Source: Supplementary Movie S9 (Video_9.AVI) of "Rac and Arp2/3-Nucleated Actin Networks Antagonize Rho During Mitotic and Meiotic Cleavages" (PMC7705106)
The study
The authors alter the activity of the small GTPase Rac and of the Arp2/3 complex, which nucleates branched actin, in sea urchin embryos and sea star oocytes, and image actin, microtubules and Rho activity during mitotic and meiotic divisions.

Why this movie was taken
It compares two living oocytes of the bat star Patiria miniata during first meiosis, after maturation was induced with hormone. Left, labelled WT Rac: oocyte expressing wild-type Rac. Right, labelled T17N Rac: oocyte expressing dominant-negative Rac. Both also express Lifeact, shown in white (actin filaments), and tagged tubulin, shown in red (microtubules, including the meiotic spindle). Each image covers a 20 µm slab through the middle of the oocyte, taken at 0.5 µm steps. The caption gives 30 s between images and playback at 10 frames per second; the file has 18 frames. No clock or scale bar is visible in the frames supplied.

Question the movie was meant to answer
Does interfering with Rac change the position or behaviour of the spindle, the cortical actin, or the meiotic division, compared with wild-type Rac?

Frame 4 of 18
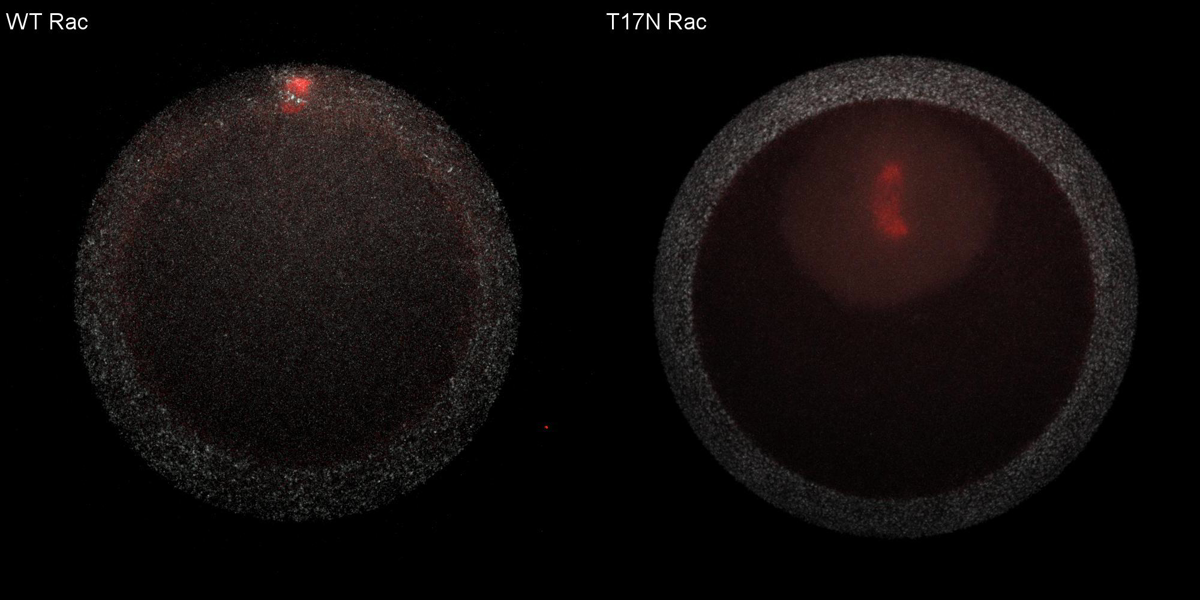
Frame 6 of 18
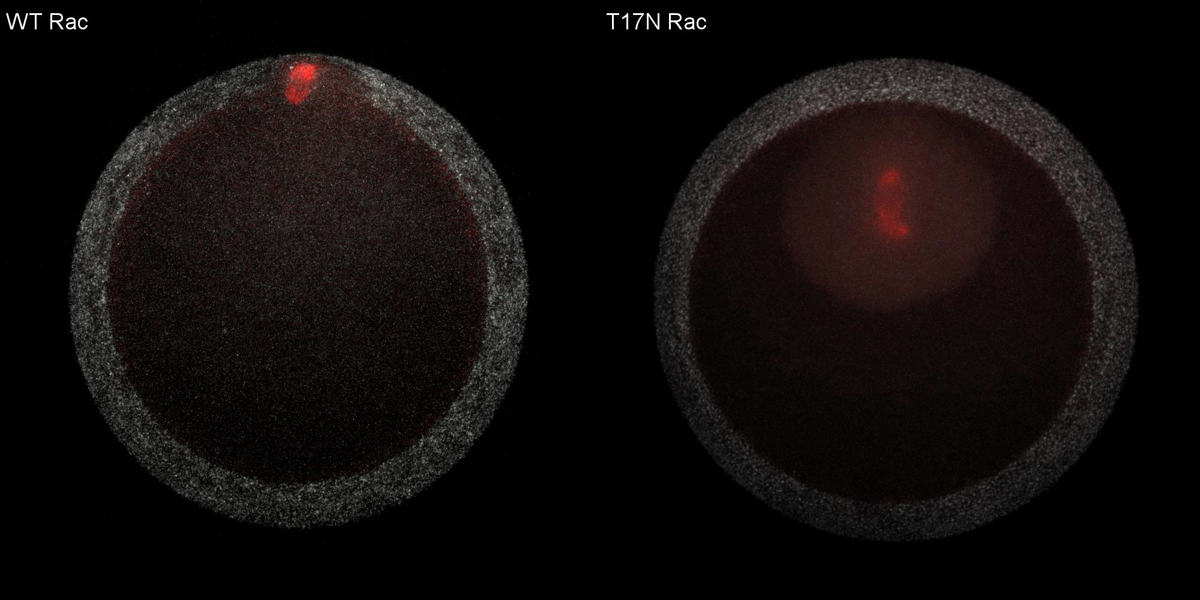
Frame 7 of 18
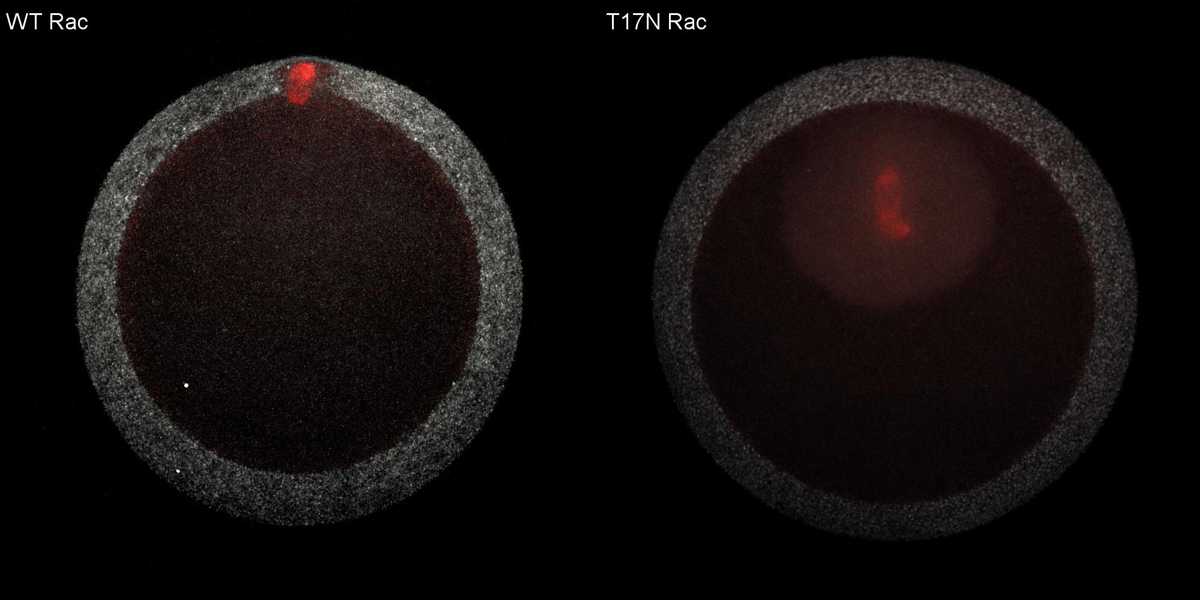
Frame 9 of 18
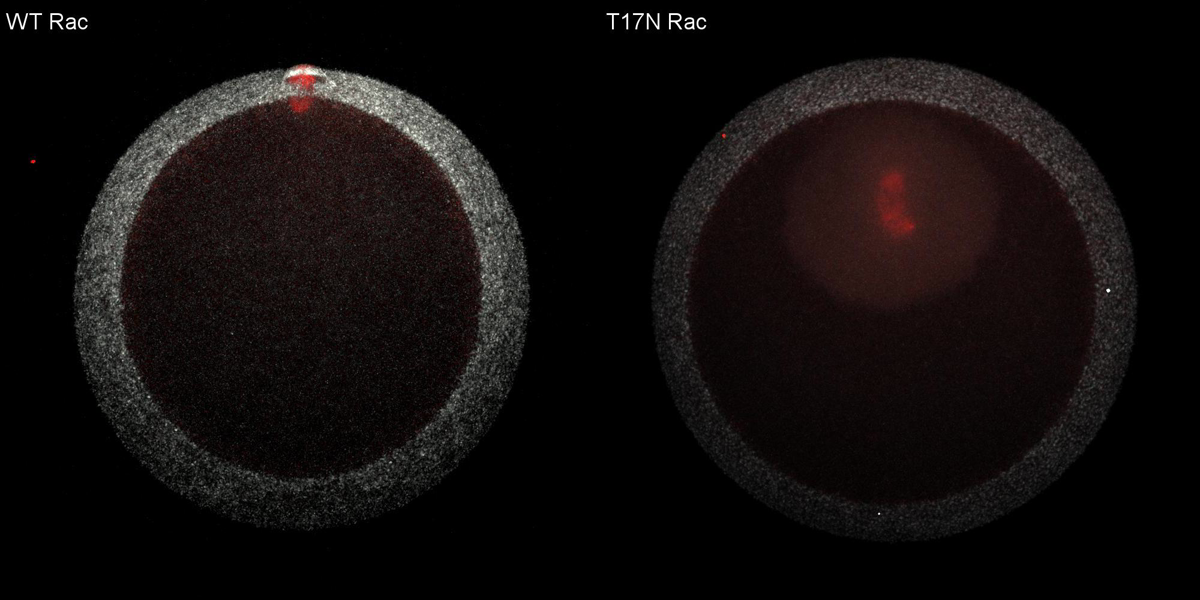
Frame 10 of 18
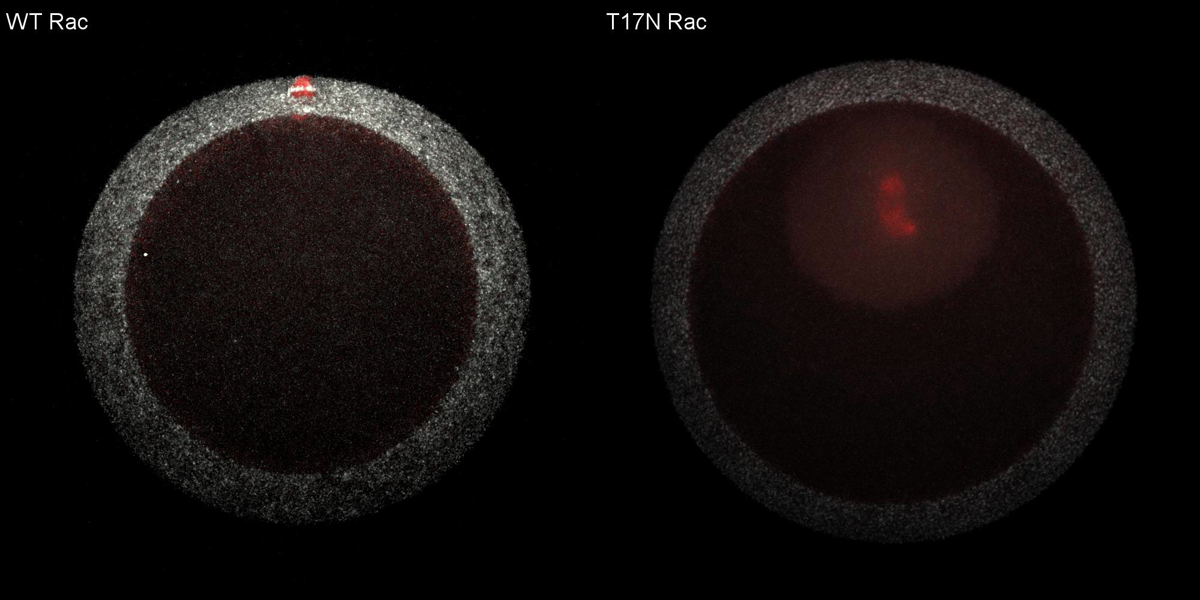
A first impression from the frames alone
Actin recovery spares a cap over the spindle, closes in on it, and the contractile ring appears at the rim of the closing gap. Seen: cortical Lifeact rises over the vegetal side and flanks but leaves a wide actin-poor cap (frames 5-6). The cap shrinks to a narrow gap around the spindle (frame 7) and then a small oval (frame 8). A bright arc appears at that rim (frame 9) and becomes a bar crossing the tubulin (frame 10). Known: a vegetal-to-animal Rho and myosin contraction wave occurs in sea star oocytes. Inference: the spindle or chromatin may delay local actin assembly, so the ring could form from the arrested edge of the travelling actin domain rather than being laid down separately at the spindle middle. The gap also marks the site that bulges. A separate spindle-induced Rho zone that happens to coincide with the gap edge is an alternative.

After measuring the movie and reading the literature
Contractile ring forms at actin-gap edge over spindle
In four of four sea star oocytes with a spindle docked end-on, the cortex over the outer spindle pole stayed poor in actin or active Rho, and the ring that pinches off the polar body brightened at that patch's edge; the pattern is already in print for starfish.

What was not tested comes first. No movie removes a spindle pole or moves the spindle without a drug, so the cause of the gap and the source of the ring are inferences.

When a sea star oocyte makes its first polar body, a contraction wave runs from the vegetal pole to the animal pole, where the spindle is docked. The first reader saw the wave's actin stop short of the spindle, close in, and a ring appear at the edge of the shrinking gap.

That observation holds. In the wild-type Rac oocyte, Lifeact peaks first vegetally (frame 6), then at the equator, then near the animal pole, and last over the spindle (frame 11). Over the spindle it falls from 98 to 43 before the wave and stays low in frames 6-7 while the flanks double. A thin arc outlines the gap in frame 8 and thickens in frames 9-10. The frame 5 cap is not clear.

Gap and edge ring occur in 4 of 4 scorable oocytes with an end-on docked spindle: S9, S5, S6 and S8 DMSO. Face-on in S6, a disc low in active Rho shrinks from 47 to 11 pixels in radius, with a distinct Rho ring on its edge from frame 8. In S5 the actin edge is sharp one to two frames before a ring stands out. The S7 file duplicates S6.

The explanation is partly supported. In 1 of 1 oocyte with a deep spindle and a strong wave, under CK-666, there is no gap. In S8 DMSO the flanks are already actin-rich and the gap opens by loss at the pole, so it is not always an unreached wave front. The source shows midzone Rho foci when the wave is suppressed. I favour a pole-linked low zone with a spindle-driven ring at its edge (about 50%). Because the edge precedes the ring, an edge that turns into the ring is not excluded (about 25%). Also against my reading, the gap starts wider than the tubulin lobe and fits it only later.

In one CK-666 oocyte with a flat spindle, two dips lie roughly over the two tubulin lobes. The second is shallow, and the tubulin measure can be biased. It is a lead from one cell.

Source Figure 4A shows gap and ring, but the passages read do not describe the gap. PMC3832532 already reports the starfish sequence: actin first vegetal, then animal, lost at the top and gained at the bulge base. The finding is real but already known in outline.

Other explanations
1. The ring is the arrested edge of the travelling Rho/actin domain (first reader). For: edge and ring coincide in 4 of 4, and the edge exists before the ring maximum (S5 frame 4, S6 frame 7). Against: in S8 DMSO no edge travels in; the source shows Rho foci at the spindle midzone in Q61L Rac oocytes where the wave is suppressed (Fig 5D), though those make no ring. Not excluded: about 25%.
2. Independent midzone Rho zone, with the gap edge coincidental. For: Fig 5D. Against: the match holds through closure in S5 and S6. About 15%.
3. Stretched or Arp2/3-rich bud cortex excluding Rho. For: Fig 4A shows ArpC1 at the protruding pole. Against: ArpC1 is said to be only weakly cortical until extrusion starts; dips persist in the CK-666 oocyte. Arp2/3 could not be measured here because the S7 file duplicates S6. About 8%.
4. Projection or spindle-volume artefact. Against: a spindle below cannot subtract cortical signal, and the gap is seen face-on and side-on. About 2%.

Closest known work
Nearest: PMC3832532 (opened), starfish Asterina. It summarises Hamaguchi et al. 2007 (not opened): actin accumulates first vegetally, then near the animal pole, decreases at the top of the animal pole and increases at the base of the bulge; its Fig 7 maps this and Fig 8 proposes the furrow arises there. Same: essentially the whole observation. Left as new: live coincidence of the Rho ring with the gap edge (visible in the source's own Fig 4A) and the one-cell flat-spindle comparison.
PMC5636809 (opened): wave follows a cdk1-cyclinB gradient; strength and overall pattern survive nocodazole. Explains the travelling domain, not the gap.
PMC7571700 (opened), C. elegans: actomyosin-depleted membrane inside the meiotic ring out-pockets. Same concept, other animal.
PMC9206115 (opened): RGA-3/4 and Rho at the starfish polar body furrow; no gap analysis in passages read.
PMC3179692 (abstract only), mouse: actomyosin cap and ring; the cap is actin-rich, the opposite sign.

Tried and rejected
- S7 as an Arp2/3 test: supplied file identical to S6.
- Gap width at 75% of flank in angular bins: read 0 in most gap frames (0-6 deg), too coarse; replaced by profiles and circle fits.
- T17N as a no-gap control: no wave, so no test.
- S6 circle fits for frames 4-6 score low (1.4-1.7) and jump in radius (32, 35, 59 px); not used. S5 frame 3 also scores low (1.8), so its 53 px is rough.
- Radial profiles centred on the tubulin box were off-centre and blurred the ring; replaced.
- First-pass S8 CK-666 ratio (0.83-1.55) averaged across the dips, giving no gap; crops and a band profile showed two dips.
- The claim that the S6 ring is on the edge throughout frames 7-10 was cut to frames 8-10.

